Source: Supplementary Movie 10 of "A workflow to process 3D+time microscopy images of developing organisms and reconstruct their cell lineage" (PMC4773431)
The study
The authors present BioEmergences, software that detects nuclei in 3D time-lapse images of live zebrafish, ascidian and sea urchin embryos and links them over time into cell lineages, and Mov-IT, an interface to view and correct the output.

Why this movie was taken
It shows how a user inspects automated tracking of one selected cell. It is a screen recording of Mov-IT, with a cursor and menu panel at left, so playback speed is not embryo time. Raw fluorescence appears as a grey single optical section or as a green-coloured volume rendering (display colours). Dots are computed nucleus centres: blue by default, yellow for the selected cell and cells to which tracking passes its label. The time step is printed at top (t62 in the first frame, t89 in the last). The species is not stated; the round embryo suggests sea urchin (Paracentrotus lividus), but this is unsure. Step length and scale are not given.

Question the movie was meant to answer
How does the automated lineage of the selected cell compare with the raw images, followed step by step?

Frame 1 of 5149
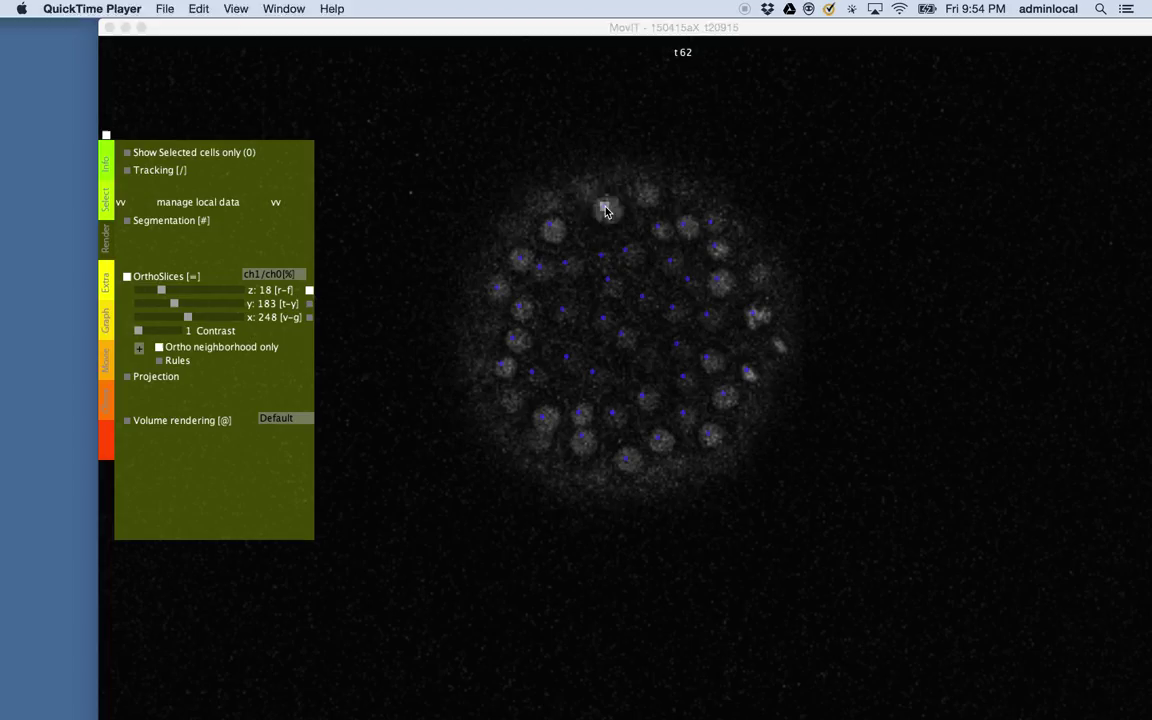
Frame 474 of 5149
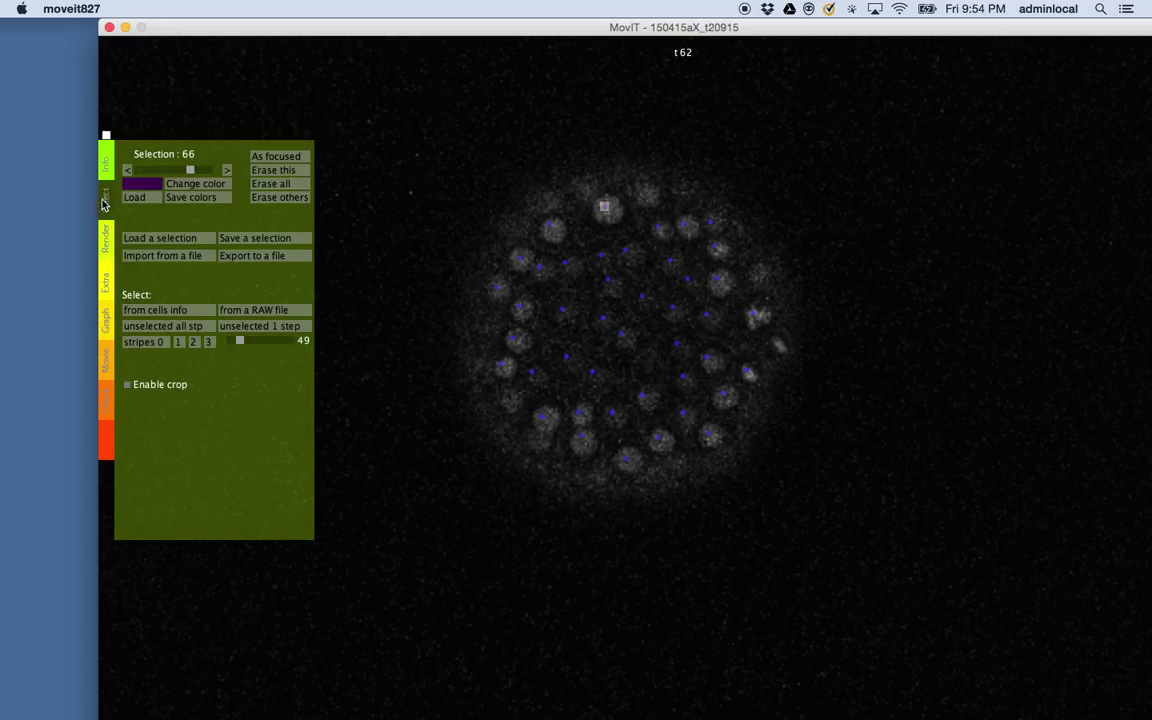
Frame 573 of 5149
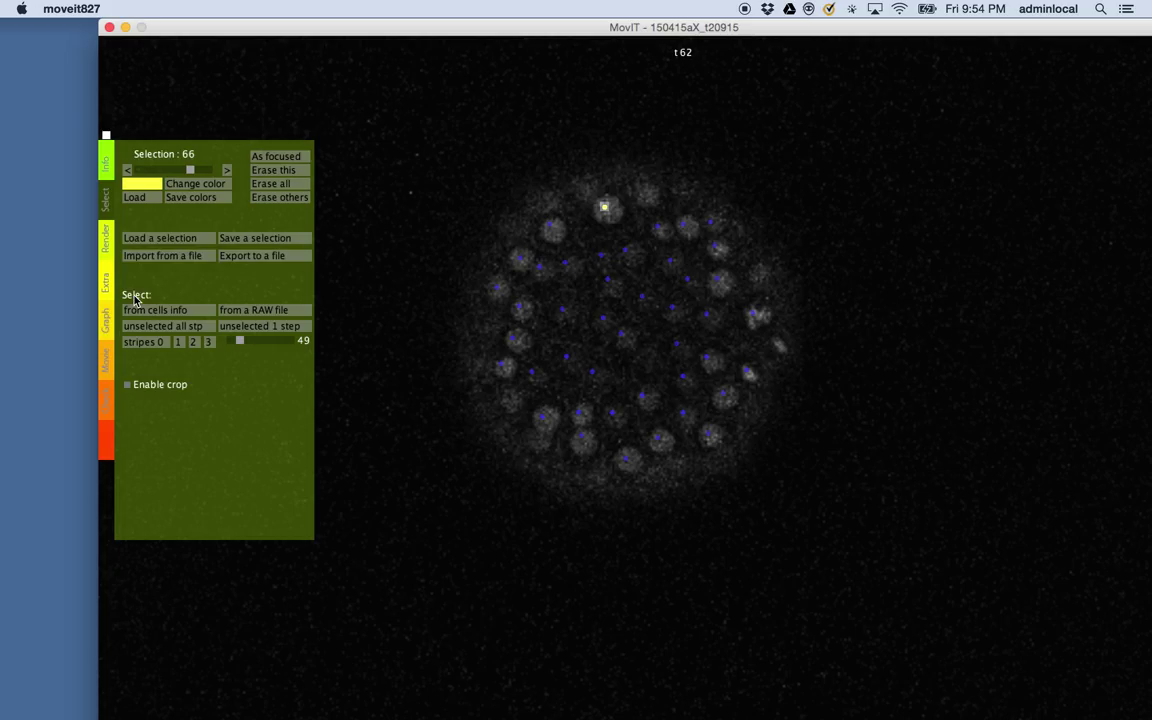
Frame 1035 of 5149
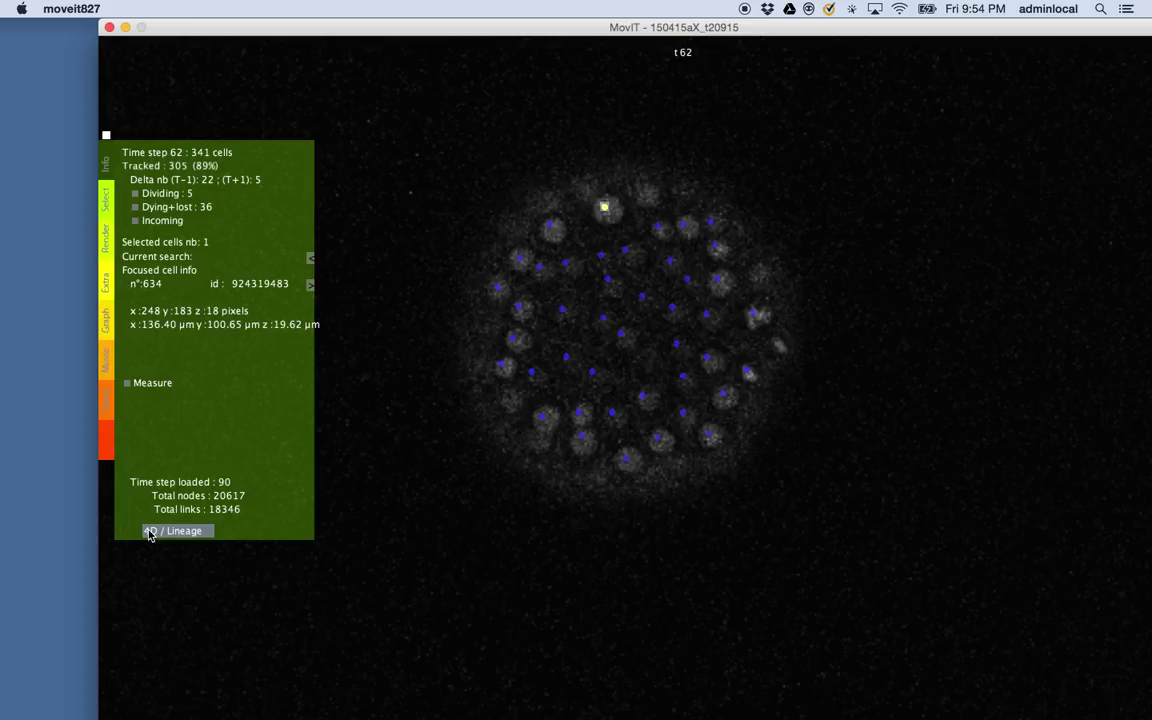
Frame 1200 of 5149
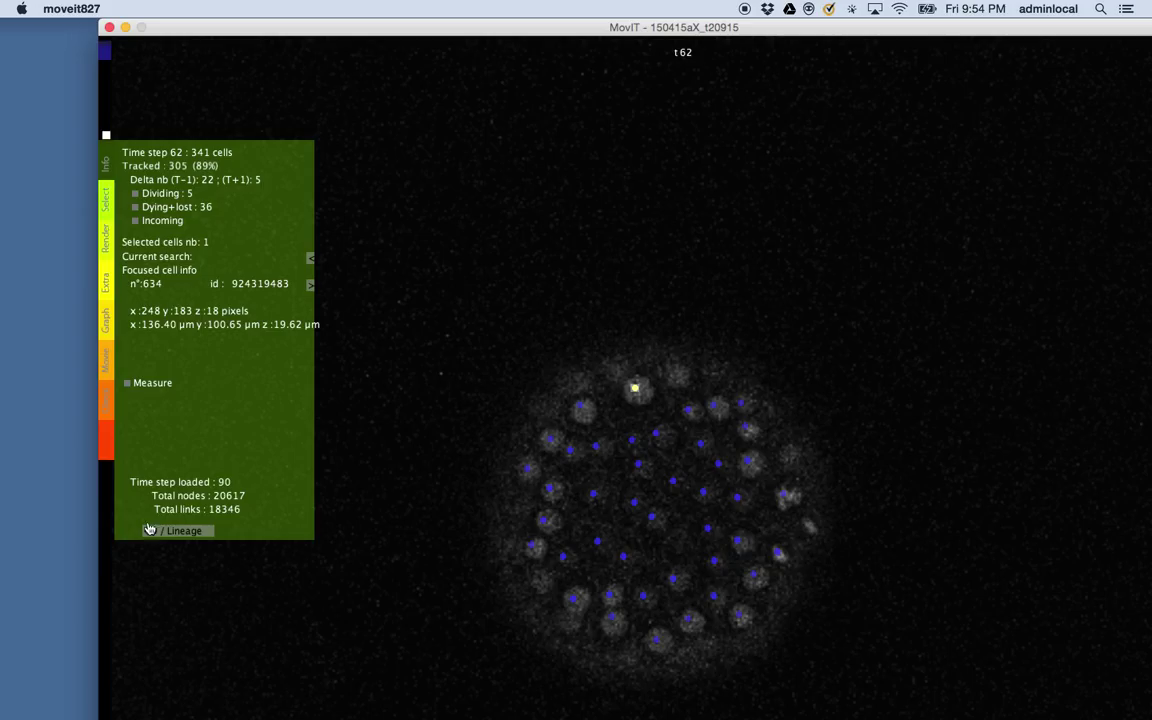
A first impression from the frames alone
Recorded divisions far exceed the net gain in nuclei. Seen: cells listed as dividing are 5, 21, 15 (16 after the edit), 9, 25, 22, 9 and 19 at the eight sampled steps, about 16 per step. Over the 26 steps from t62 to t88 that would mean roughly 400 divisions, but detected nuclei rise only from 341 to 427. The raw sections show only a few condensed bodies at a time. A check on scale: a net gain of 86 is about 3 divisions per step; if chromatin stays condensed for about 6 steps, as in the founder, about 5% of cells should look mitotic, which fits the few seen. Inference: most automatic forks may be false, so this dataset would have both false divisions and missed ones (the founder's). A raw division rate would then overstate proliferation about fivefold. Real births offset by undetected nuclei remain possible.

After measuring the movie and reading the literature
Most divisions logged by the tracker look false
In one uncorrected computer tracking of a sea urchin blastula the software logs 400 cell divisions over 26 time steps, but the authors' own hand-checked cell count for what is probably the same embryo implies only about 130, so roughly two thirds or more of the logged divisions are probably tracking errors.

The decisive test could not be run. Forks are not drawn in this recording, so none of the 400 could be checked against its chromatin. What follows rests on totals from one embryo.

A blastula that divides without dying must gain one cell for every division. Here the books do not balance. The panel is readable at every step from t62 to t89. From t62 to t87 the tracker lists exactly 400 dividing cells, while detected nuclei rise from 341 to 427, a gain of 86. The reader's count was right.

The reader's argument was incomplete. The panel also lists 1,375 'dying+lost' nuclei, and the arithmetic implies 1,061 that appear without a parent. With tracks breaking this often, 400 against 86 cannot by itself separate false forks from missed nuclei.

An outside standard helps. The voxel size is that of data set Pl1, not Pl2, and the file has 90 steps. By eye, Movie 10 turned about a quarter circle resembles Movie 3 mitosis by mitosis. Blind matching was weak: image correlation failed, and 14 of 25 mitotic figures matched at the expected time, only one more than the next best offset. I put the identity at about 90%. If it holds, the window is 7.90-9.39 hpf, when the expert-checked cell number rises from about 417 to about 546 (read by eye). The authors state that no cells die at these stages. About 129 real divisions then face 400 recorded ones, and at least about 68% of the forks are false.

Raw chromatin agrees but samples little. During t80-t85 the displayed section shows 0-2 small bright objects, yet 102 forks are listed across the embryo. The section holds about a tenth of the nuclei. A count of condensed bodies in Movie 3 showed no relation with forks, but it was unreliable.

Two corrections follow. The overstatement is about threefold, not fivefold, because the automatic count runs about a fifth below the curated one. And the mechanism stays untested: the group's later paper links nuclei without a predecessor to their nearest neighbour as mitoses (PMC5133568), which would turn a flickering nucleus into a false birth. Doubled dots, another cause, were rare in the sections.

This is ordinary. The source paper already reports false mitoses in zebrafish of 37% on average and about 60% in later windows, illustrates them, and curated its sea urchin data by hand. Only the raw sea urchin figure seems unprinted. The lesson is to check births against losses and parentless starts before quoting a division rate.

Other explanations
1) Most forks are real, births hidden by missed nuclei (about 8%). For: the automatic count is about 20% below the curated one; unseen depths hold most nuclei. Against: curated gain about 129, not 400, explaining only about 43 of the 314 excess; few condensed figures at t80-t85 against 102 forks.
2) Real deaths balance real births (under 1%). Against: authors state no death; 35-70 losses per step would destroy an embryo that looks intact.
3) The embryo is not Pl1, so the curated curve does not apply (about 10%; does not by itself make forks real). For: file name 150415aX suggests a 2015 date; blind image matching was only weak. Against: voxel size, step count, visual match.
4) 'Dividing' counts something else (about 2%). Against: one repaired link raised it by one.
5) That the census gap alone proves false forks: rejected. 400 - 86 = 314 equals lost minus parentless by identity.

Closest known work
Nearest: PMC4773431 (opened; source): same software, false and missed divisions scored, in zebrafish; late windows 59-62.5% false. Left as new: only the sea urchin number (400 against about 129) and the budget of ends and parentless starts.
PMC5133568 (opened in passages): same group, five sea urchin embryos, linking step described, false mitoses corrected by experts; no raw rate in the passages read.
PMC7614077 (opened in passages): counts false-positive divisions in mouse, fly and zebrafish with other software.
PMC7580893, PMC13106940 (abstracts only): trackers with correction.

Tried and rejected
Green-body count in Movie 3 against forks per step: Spearman -0.26, p 0.19; unreliable (rendering contrast changes, one hemisphere), no conclusion. Close dot pairs as doubled detections: 0-2 per section, which does not support doubling as the cause, though touching dots merge. Whole-image correlation of Movies 10 and 3: expected pose not singled out. Point matching: 13 of 25, tied (scale range too small), then 14 of 25 against 13 for the next offset, and 12 against 11 with a stricter threshold; mirror pose slightly ahead of the unmirrored one. Earlier wording that my result stands well above published rates was withdrawn: 37% is an average and late windows are near 60%. Five literature searches gave no raw sea urchin rate.

